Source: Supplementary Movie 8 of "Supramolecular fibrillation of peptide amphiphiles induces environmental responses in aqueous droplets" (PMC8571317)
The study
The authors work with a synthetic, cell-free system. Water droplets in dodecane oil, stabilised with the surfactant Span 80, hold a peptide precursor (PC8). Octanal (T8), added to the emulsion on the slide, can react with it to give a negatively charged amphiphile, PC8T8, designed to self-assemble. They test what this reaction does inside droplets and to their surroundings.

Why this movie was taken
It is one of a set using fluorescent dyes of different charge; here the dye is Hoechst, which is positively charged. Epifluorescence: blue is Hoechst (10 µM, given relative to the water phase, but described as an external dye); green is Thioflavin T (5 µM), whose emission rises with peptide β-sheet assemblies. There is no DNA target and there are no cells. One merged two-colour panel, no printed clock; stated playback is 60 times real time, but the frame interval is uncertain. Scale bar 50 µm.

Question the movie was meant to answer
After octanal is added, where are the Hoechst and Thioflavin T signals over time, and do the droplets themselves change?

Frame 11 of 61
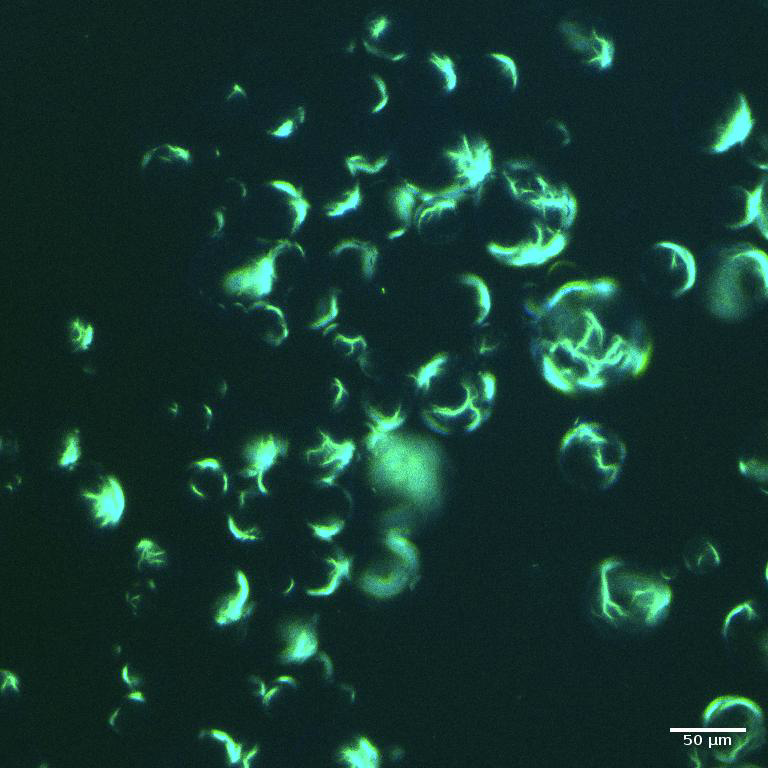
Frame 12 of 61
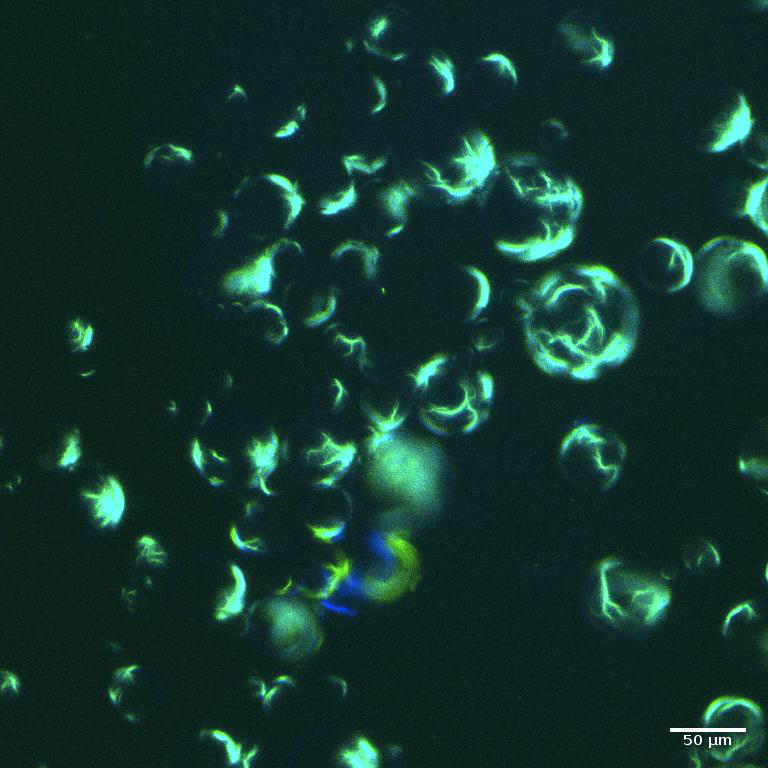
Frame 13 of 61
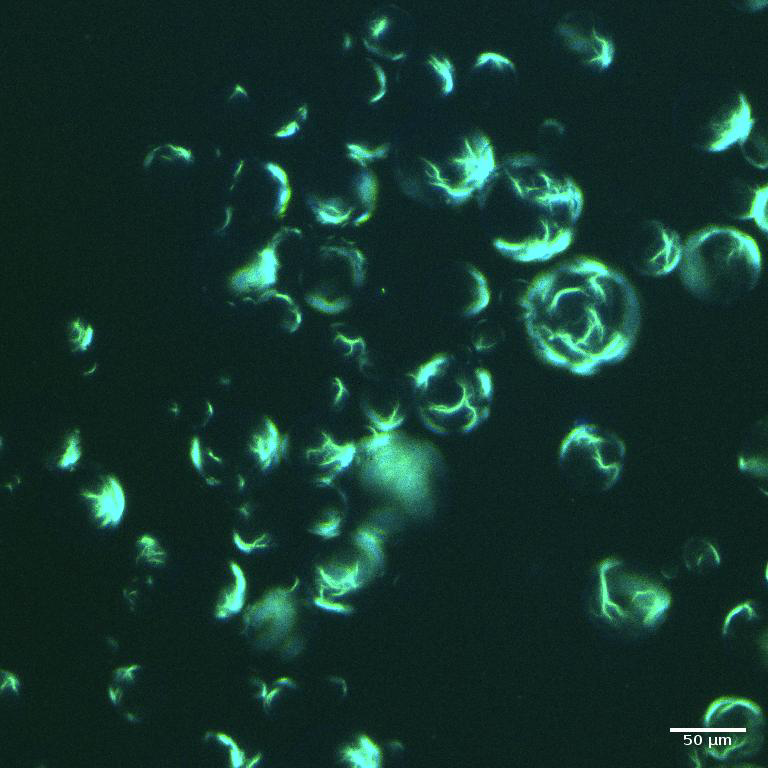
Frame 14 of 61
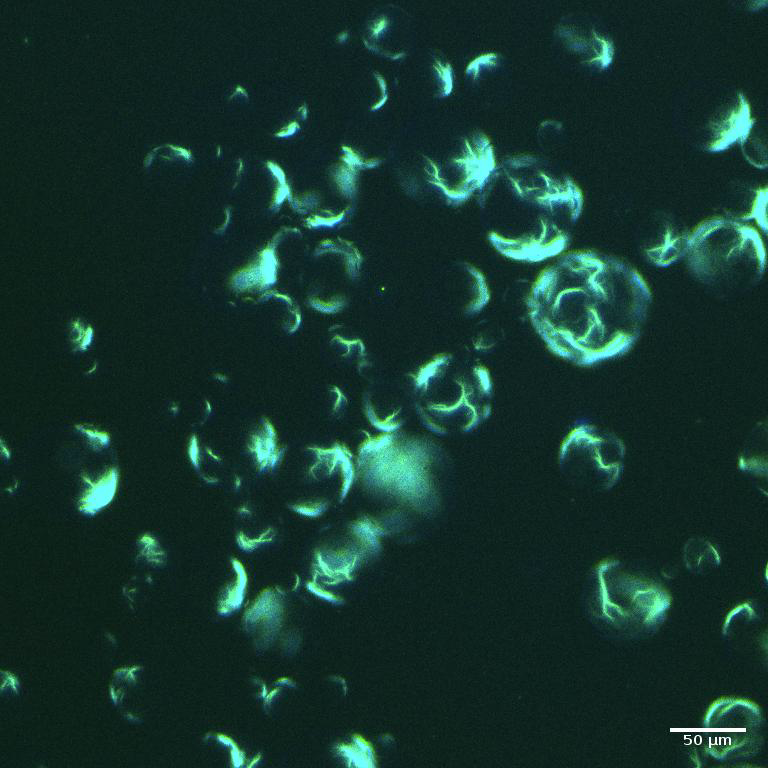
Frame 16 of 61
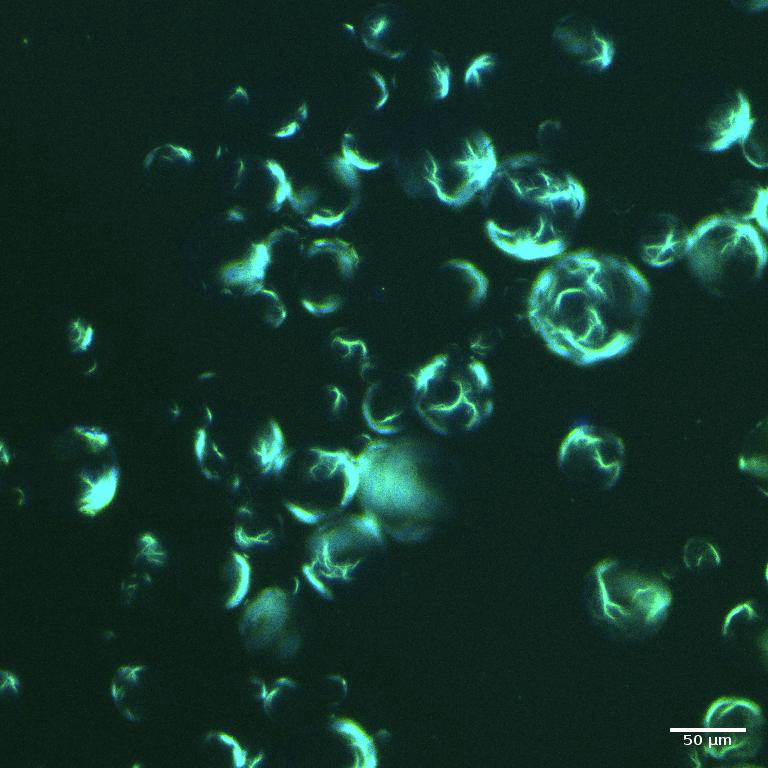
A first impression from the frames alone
A fusion burst ends in stable contact, possibly because fusion needs two bare interfaces. Seen: between frames 8 and 14 several capped droplets probably merge. In several products the surviving caps end up on opposite sides of one outline, as expected if the uncovered faces met. From about frame 14 the 76 µm body touches its upper neighbour for the rest of the movie without merging. The neighbour's thick lower cap lies beside that contact, and the 76 µm body has a nearly complete wall. Inference: partial PC8T8 caps leave weak Span 80 patches where fusion starts. Fusion then reduces interface area, which concentrates fibre film until coverage blocks further merging. This would be a self-limiting route to larger, fibre-walled compartments. Loss of early flow is the main rival.

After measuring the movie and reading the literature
Fibre-lined droplets can fuse; bare faces not required
A burst of droplet merging and one long-lasting touching pair are real, but in none of the six merging pairs measured were both touching faces bare, so the idea that only bare faces fuse and that a fibre wall stops fusion is not supported.

After octanal arrives, droplets fill with peptide fibres that gather into bright caps. The first reader saw a burst of merging end with a large droplet resting against a neighbour, and proposed that only bare faces fuse, so growing fibre coverage shuts fusion down.

What could not be tested comes first. Nobody here controlled cap angle, coverage or flow, so cause is inferred. One fusion in the no-dye movie appears to start where one droplet's face is poor in fibre (by eye); that favours the first reader.

The events are real. Outlines merge between frames 8 and 12. The 76 µm body meets its upper neighbour at frame 14 and stays against it to frame 61, about 23 minutes if the 30 s interval read from Supplementary Figure 8 holds.

The strict mechanism is not supported. I compared signal at the contact with the rest of the outline in six fusing pairs, four here and two in rhodamine 6G movies, moving the hand-set circles to test robustness. Both sides were above the rest in five of six, one side in one, neither in none. Of those five, one is an ambiguous out-of-focus fusion, one only modestly above (pair B), and one, the walled pair, weak on its larger droplet. That walled pair had dye-bright cortex over 97% and 96% of its outline and still merged. This is one pair, with dye standing in for fibres.

The arrested pair also has fibre signal at its contact, but less in excess than the strongest fusing pairs. This agrees with the authors' view that bundling at the contact promotes fusion, but one clear arrested pair cannot establish it. A second unfused contact is fibre-poor on one side only.

The burst ends as motion falls from roughly 2-7 pixels per frame before frame 14 to about half a pixel after frame 18. Some of that motion is made by the fusions themselves, and a pair already touching needs no flow to meet. Slow film rupture, fibre bridging, a height difference or less dye remain open.

The source paper already reports stochastic coalescence by fibre bundling at adjacent cortices, greater with cationic dyes, and tight lasting contacts. Supplementary Figure 10 gives a 17.6% mean diameter increase with Hoechst, and Supplementary Figure 11 shows Thioflavin T peaking at contacts, n=24. Coverage-limited coalescence and contact bridging are known for particle-coated drops. What remains is a modest question: why some fibre-bearing contacts fuse and others hold.

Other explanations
(1) Bare-to-bare fusion then arrest by coverage. For: caps lie apart in products, the 76 µm body has a near-complete wall, the movie 5 16->17 event, pair D half-fits. Against: 0 of 6 measured pairs bare on both sides, and a walled pair fused. Caps also rotate without fusion, so product cap position is weak evidence. A weaker form, that fibre-poor patches sometimes help, is not excluded. Strict form 0.07.
(2) Fibre bridging holds touching pairs unmerged. For: S1 has fibre signal at contact; paper's Sup. Fig. 11; PMC11948060. Against: similar or stronger contact signal fused in A and 6b. 0.4 as a contributor.
(3) Contact only apparent, at different heights. One plane cannot exclude it; outlines fairly sharp, gap constant. 0.15.
(4) Less dye or octanal late. Blue background falls, untestable here. 0.2.
(2)-(4) can coexist.

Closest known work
Nearest: PMC8571317 (source, opened), which reports the coalescence and the lasting fibre-rich contacts, with a fibre-bundling mechanism opposite to the first reader's. Left as new: only that one walled pair in movie 6a fuses and that one pair here rests unfused for about 23 min, neither singled out in passages read. PMC6005886 (passages opened): particle-coated drops coalesce until coverage stops it; same logic as the first reader, different system. PMC11948060 (passages opened): sparsely covered drops held unmerged by particle bridges at contact; like S1, but particles. PMC11736840 (search opening only): arrested coalescence by interfacial jamming.

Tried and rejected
Bare-to-bare fusion searched in 6 fusing pairs: 0 found, after jittering circle position and radius. Dropped my earlier statement that S1 is capped just like the pairs that fused: its contact excess is lower than in A, C and 6b. Also dropped S2 as a bare contact: only one side is poor. Movie 5 was viewed closely after the first draft and gave one event against me. Local changes inspected after frame 20 were not clear merges. Drift is sub-pixel after frame 14, green saturation up to 2% of pixels, no repeated frames.

